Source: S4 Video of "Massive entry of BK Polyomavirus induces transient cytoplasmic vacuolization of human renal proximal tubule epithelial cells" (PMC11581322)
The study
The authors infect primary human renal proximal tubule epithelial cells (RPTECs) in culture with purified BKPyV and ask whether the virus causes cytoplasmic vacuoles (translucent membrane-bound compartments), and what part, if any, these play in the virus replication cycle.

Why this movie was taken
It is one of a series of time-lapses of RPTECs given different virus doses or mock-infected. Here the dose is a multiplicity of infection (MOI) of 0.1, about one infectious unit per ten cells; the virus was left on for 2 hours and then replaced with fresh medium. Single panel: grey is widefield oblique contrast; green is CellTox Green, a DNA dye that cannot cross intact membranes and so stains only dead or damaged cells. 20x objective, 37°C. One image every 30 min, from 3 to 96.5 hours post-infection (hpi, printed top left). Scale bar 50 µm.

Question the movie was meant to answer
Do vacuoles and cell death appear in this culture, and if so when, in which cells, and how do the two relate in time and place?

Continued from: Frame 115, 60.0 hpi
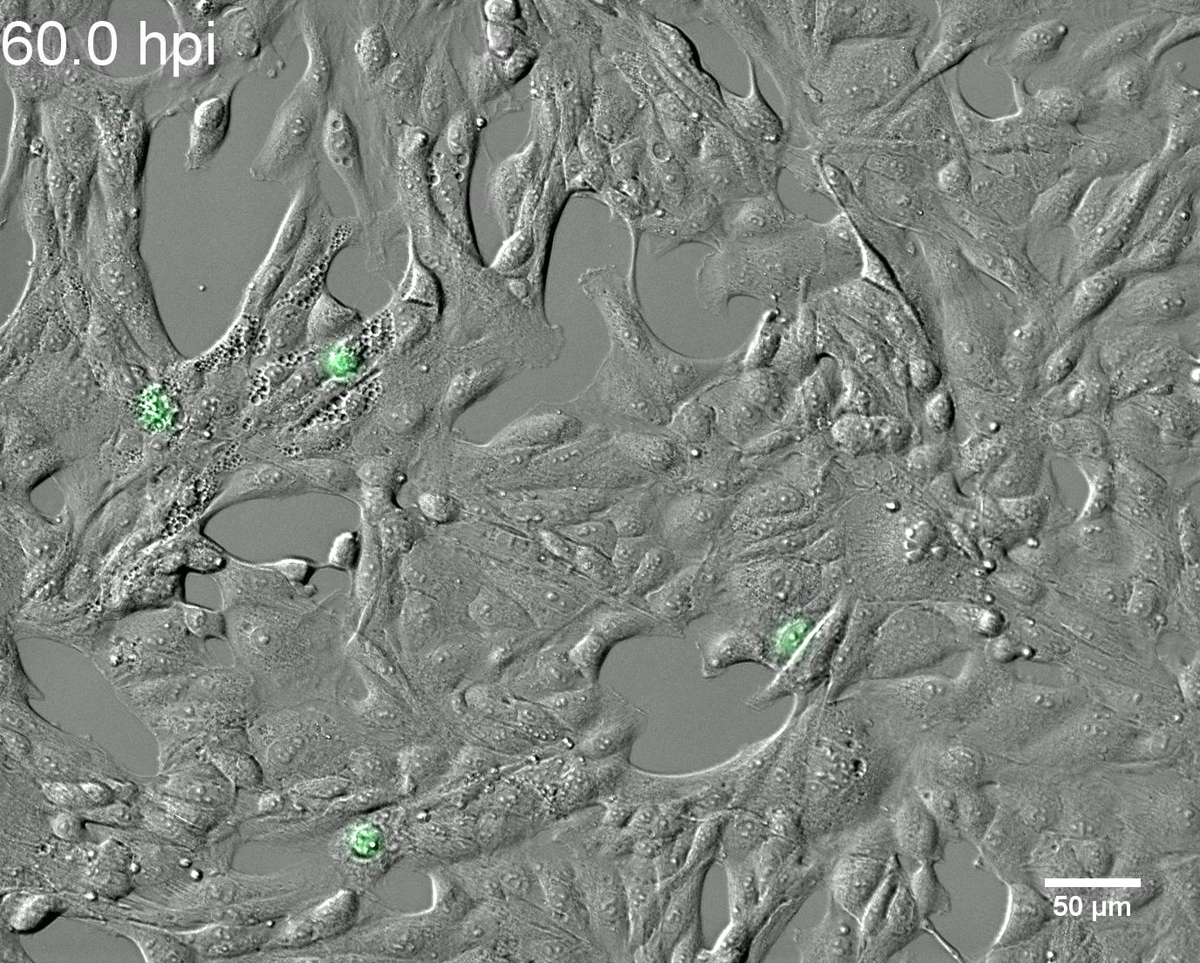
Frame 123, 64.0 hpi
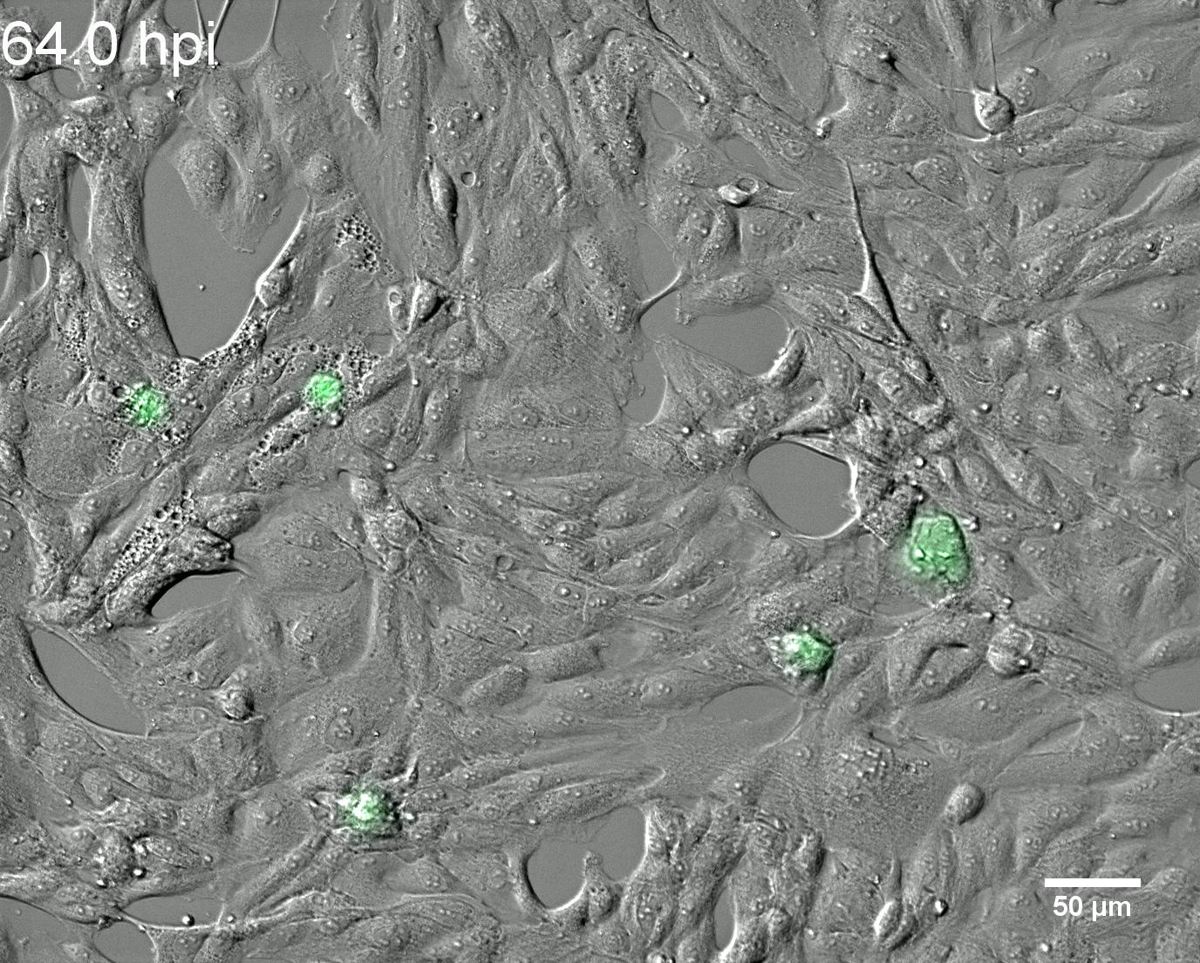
A giant spread cell ruptures between 61 and 61.5 hpi. It excludes CellTox at 61 hpi despite a central clump of rounded inclusions, then its very large, lobed nucleus takes up the dye. This DNA mass may be one polyploid nucleus, several nuclei or a swollen one. A thin granular residue marks the collapsed cell's footprint; neighbours crawl over it and cover nearly all of it by 63.5 hpi, so the surviving epithelium repairs quickly. This is not the giant of 3 hpi, which slid to the lower edge around 27 hpi and was lost from view, nor the one that vacuolated at 54–57 hpi, which survives just below. It can be followed back in place to the cell that domed and respread at 43–49 hpi, so that contraction may have been an early sign of injury. Late viral lysis could explain the death, but infection is not visible.

Around the first two corpses, vacuolated neighbours remain packed yet exclude CellTox, some more than six hours after vacuolation became evident. They still migrate, carrying their vacuoles with them, which strengthens the case that vacuolation is tolerated.

The two deaths at about 59.5 hpi have not produced a comparable wave after at least four hours, longer than the first delay. Death alone therefore seems insufficient; released virus may differ between cells, or uptake may lag.

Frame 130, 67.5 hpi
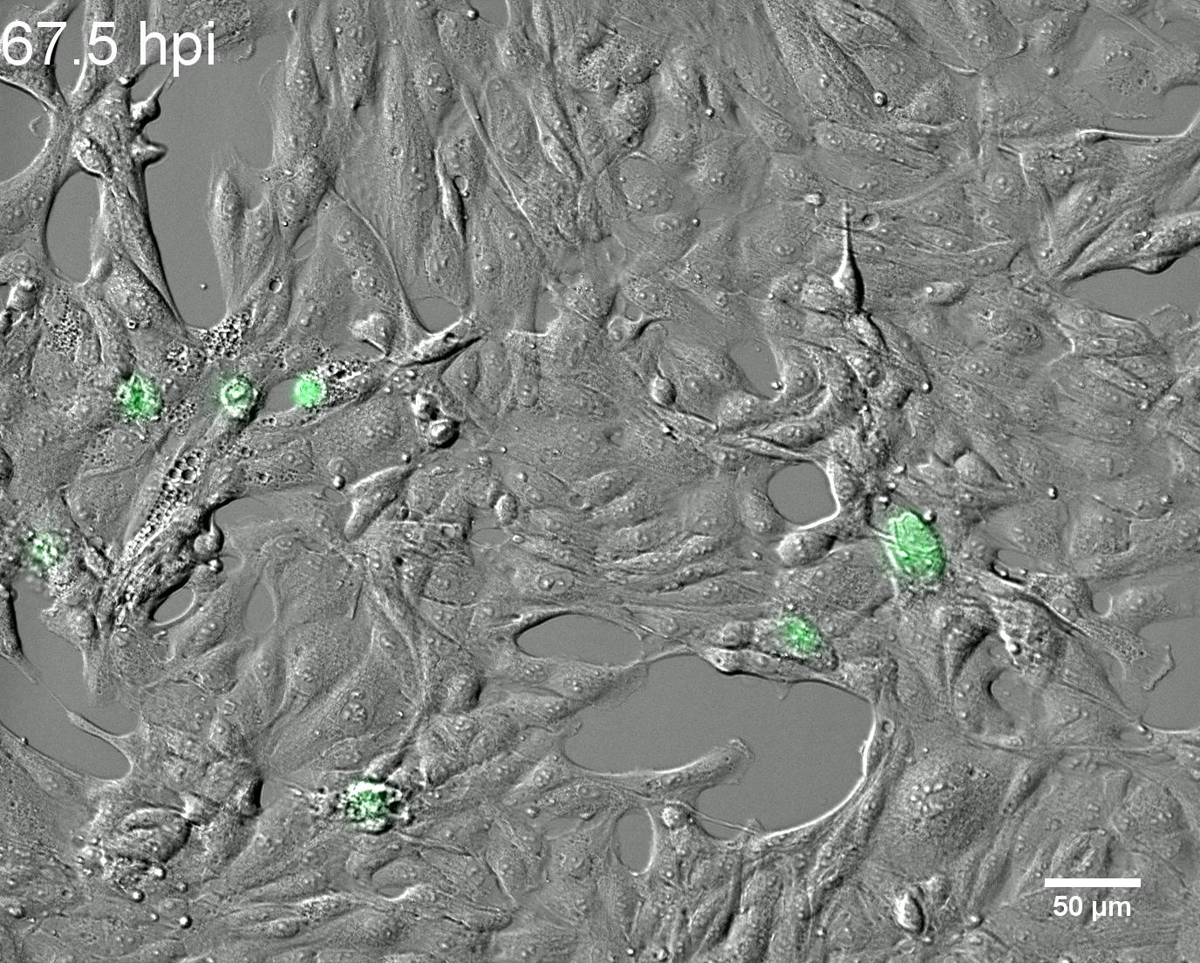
Cells are now dying inside the vacuolated focus itself, but the most vacuolated ones are not the ones seen lysing. One cell at its lower edge takes up CellTox between 65 and 66 hpi. Another, between the first two corpses, rounds up around a ring-like inclusion by 66.5 hpi and admits dye by 67 hpi, so it detaches shortly before its membrane fails. These deaths follow the first by only about 16 hours, less than a typical BKPyV cycle in other work, so they are probably late first-round infections or secondary injury.

Packed neighbours still crawl and exclude CellTox. In one, the vacuoles coarsen, probably by fusion or fluid influx. In another, above the corpses, a dense cluster thins from about 66 hpi, hinting that vacuoles can resolve, though overlap could hide them.

The other three corpses still lack a heavily vacuolated halo. A large gap opens beside one by 66 hpi without new CellTox there, so living cells have retracted.

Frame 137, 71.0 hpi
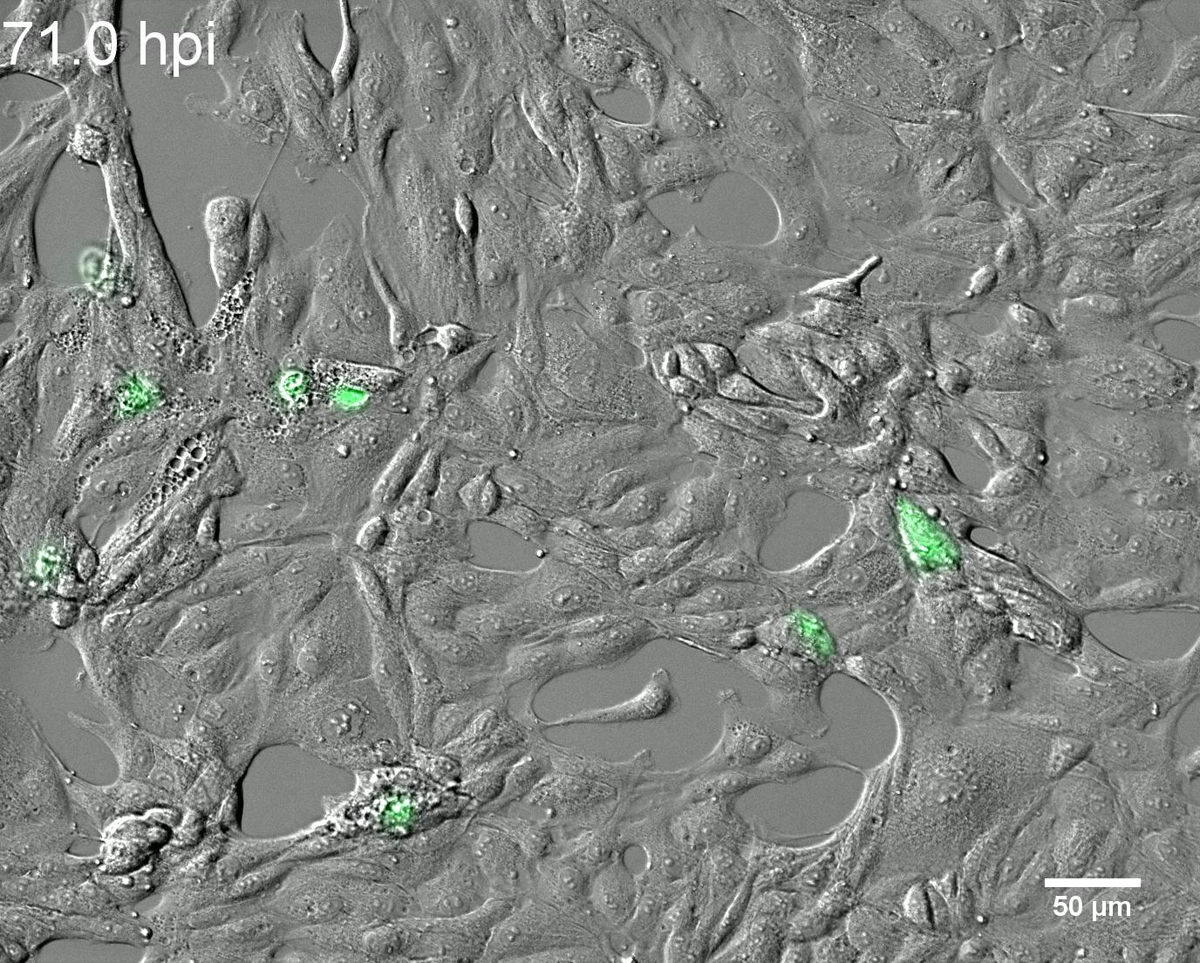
Vacuolation is now appearing at a second site, giving the test set up earlier a late, partial positive. Around the lower corpse, which lay in a tight wrinkled clump at 67.5 hpi, translucent compartments spread into surrounding cytoplasm by about 70 hpi and fill it by 71 hpi without CellTox. This is probably one or more living neighbours, though spreading of the dead remnant could contribute. A long lag fits uptake of released virus, but debris uptake remains possible. The giant corpse and its nearby companion still lack a comparable halo.

In the first focus, packed cells still exclude the dye. One vacuole cluster keeps coarsening, probably through fusion, and another persists above the corpses, which weakens my suggestion that vacuoles resolve. A blurred CellTox-positive body arrives by 70 hpi; being above the focal plane, it is probably a detached corpse and not a local death. Elsewhere, living cells bunch and bridge gaps.

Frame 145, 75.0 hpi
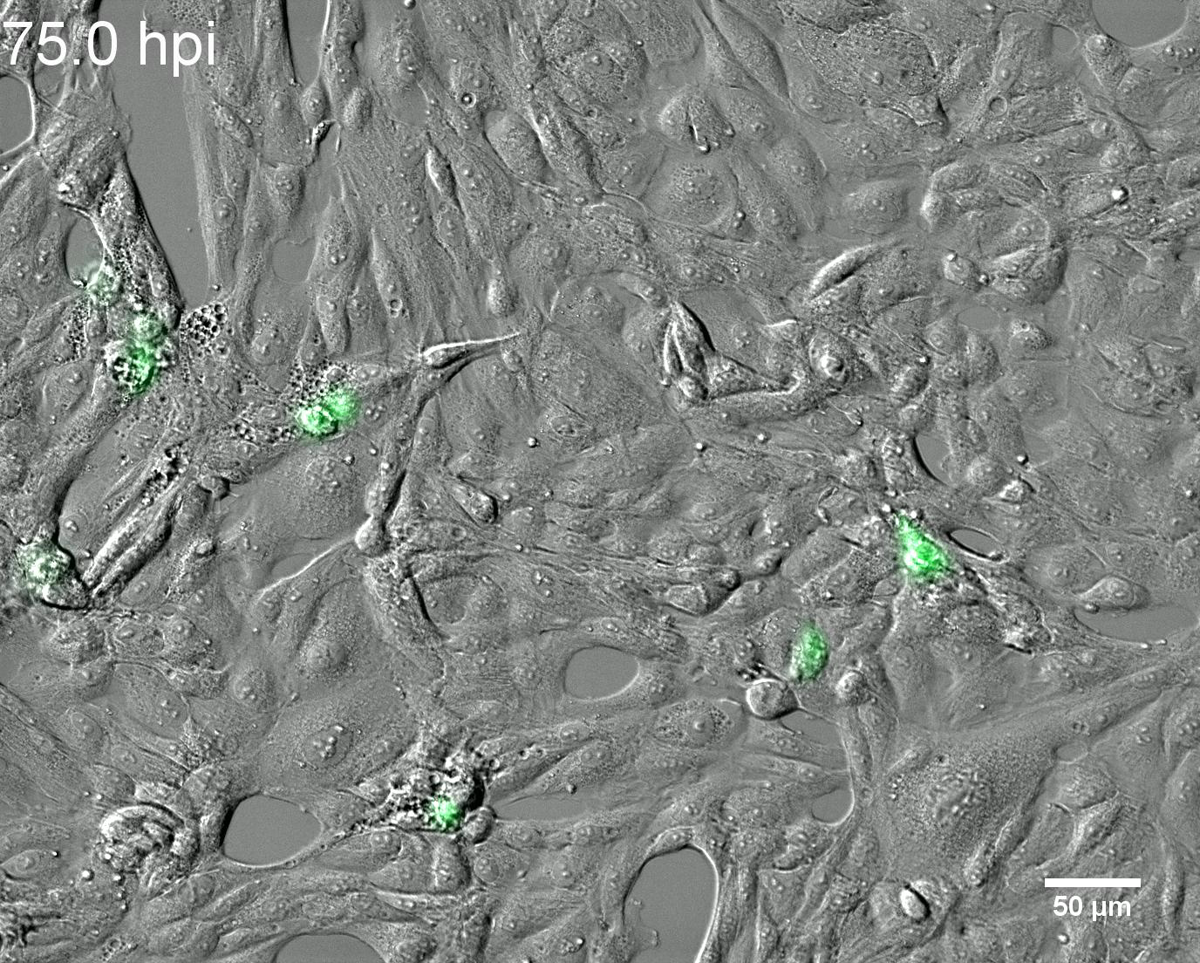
The vacuolated foci are contracting while the surrounding epithelium keeps repairing itself. In the first focus, the two right-hand corpses are drawn together by 74.5 hpi, probably by motile neighbours. The coarsely vacuolated cell below loses most of its large translucent compartments between about 72.5 and 75 hpi without taking up CellTox. This revives my suggestion that vacuoles can resolve, perhaps by fluid loss or exocytosis, though folding or overlap could hide them. The left-hand CellTox signal becomes two-lobed by 74.5 hpi: either a vacuolated neighbour has just ruptured or the old corpse has fragmented.

At the second site, the vacuolated material bunches tightly around its corpse, so vacuolation has not spread far into the layer. The giant cell's DNA becomes more compact, and its surroundings stay granular without a comparable vacuolated halo. A CellTox-negative cell rounds beside its companion by 75 hpi; mitosis or early detachment would both fit. Elsewhere, cells close several large gaps and the central bunch partly flattens, so most of the layer still adheres and migrates normally.

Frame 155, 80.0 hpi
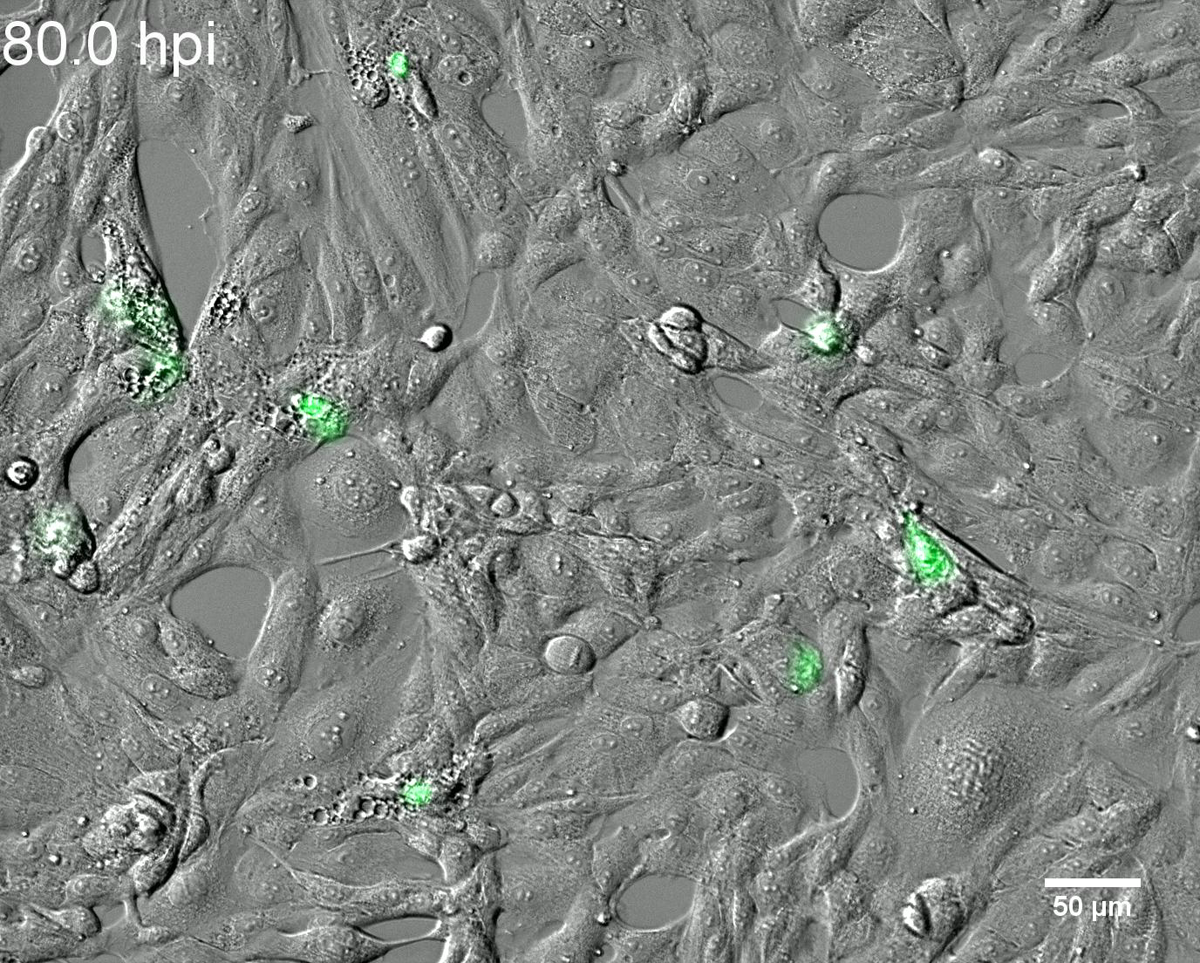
A third vacuolated focus now forms around a death that is seen in place. A spread cell near the upper edge has an intact nucleus with clear nucleoli at 75.5 hpi; by 76 that nucleus is CellTox-labelled, the cytoplasm has collapsed to a granular footprint and a gap opens beside it. A small cell next to it, only granular at 77 hpi, is pitted by 77.5 and coarsely vacuolated by 78 without taking up dye. This two-hour sequence fits rapid uptake of material released by the dying cell, virus or debris, although the neighbour's own infection remains possible.

A domed cell with rounded inclusions, right of the central bunch, ruptures by 77 hpi. It has no vacuolated halo after three hours, so the response to a death is uneven.

In the first focus, the coarsely vacuolated cell below the corpses keeps losing its large compartments and has almost none by 80 hpi, still without CellTox. Real resolution is therefore more likely than folding or overlap. The left CellTox signal stretches through a vacuolated strand, by rupture or DNA dispersal.

At the second site, the vacuolated clump spreads out again, so its contraction was temporary. The rounded cell beside the companion corpse is gone by 76 hpi without taking up dye, fitting completed mitosis or detachment. Smooth CellTox-negative round cells elsewhere suggest continuing division.

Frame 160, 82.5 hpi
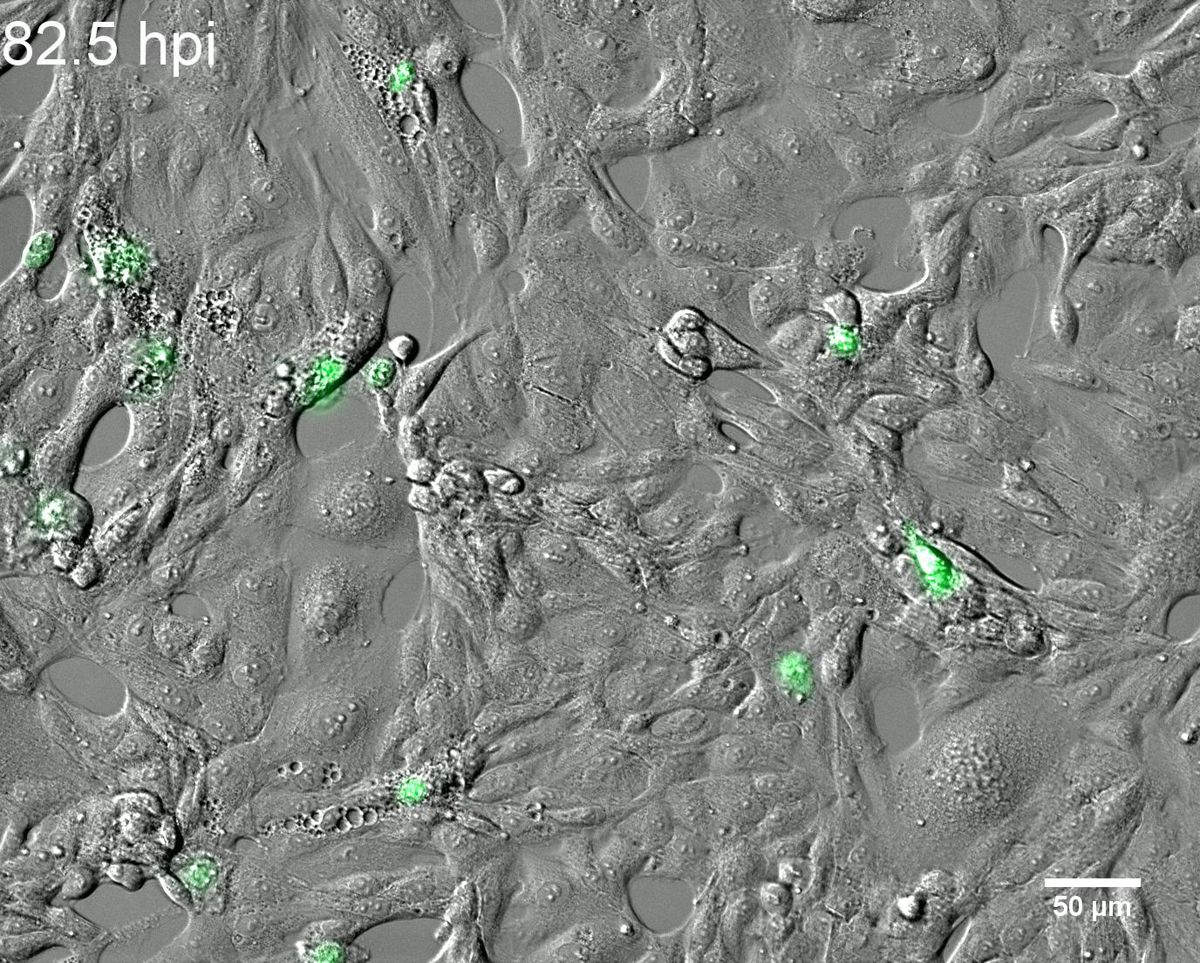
Membrane rupture is speeding up: five new CellTox-positive bodies appear in 2.5 hours, without a comparable expansion of vacuolation. At the left edge, a rounded cell excludes dye at 80 hpi, turns rough by 80.5 and is positive by 81, so detachment precedes lysis. Above it, another body looks coarsely pitted at 81.5 hpi and labels by 82. The others appear at the lower edge, beside the lower-left bunch and right of the first focus; the last could have drifted in. This is about 30 hours after the first deaths, so early second-round lysis is possible, but delayed first-round infections or secondary injury fit too.

The coarsely vacuolated cluster just above the first focus, distinct from the cell below it that lost its vacuoles, still excludes CellTox, again showing tolerance. The stretched left signal separates into two bodies, favouring separate remnants over simple DNA dispersal. At the lower site, large vacuoles line up along an elongated strand, and a few persist in cytoplasm just above. The most recent central corpse still lacks a halo after five hours.

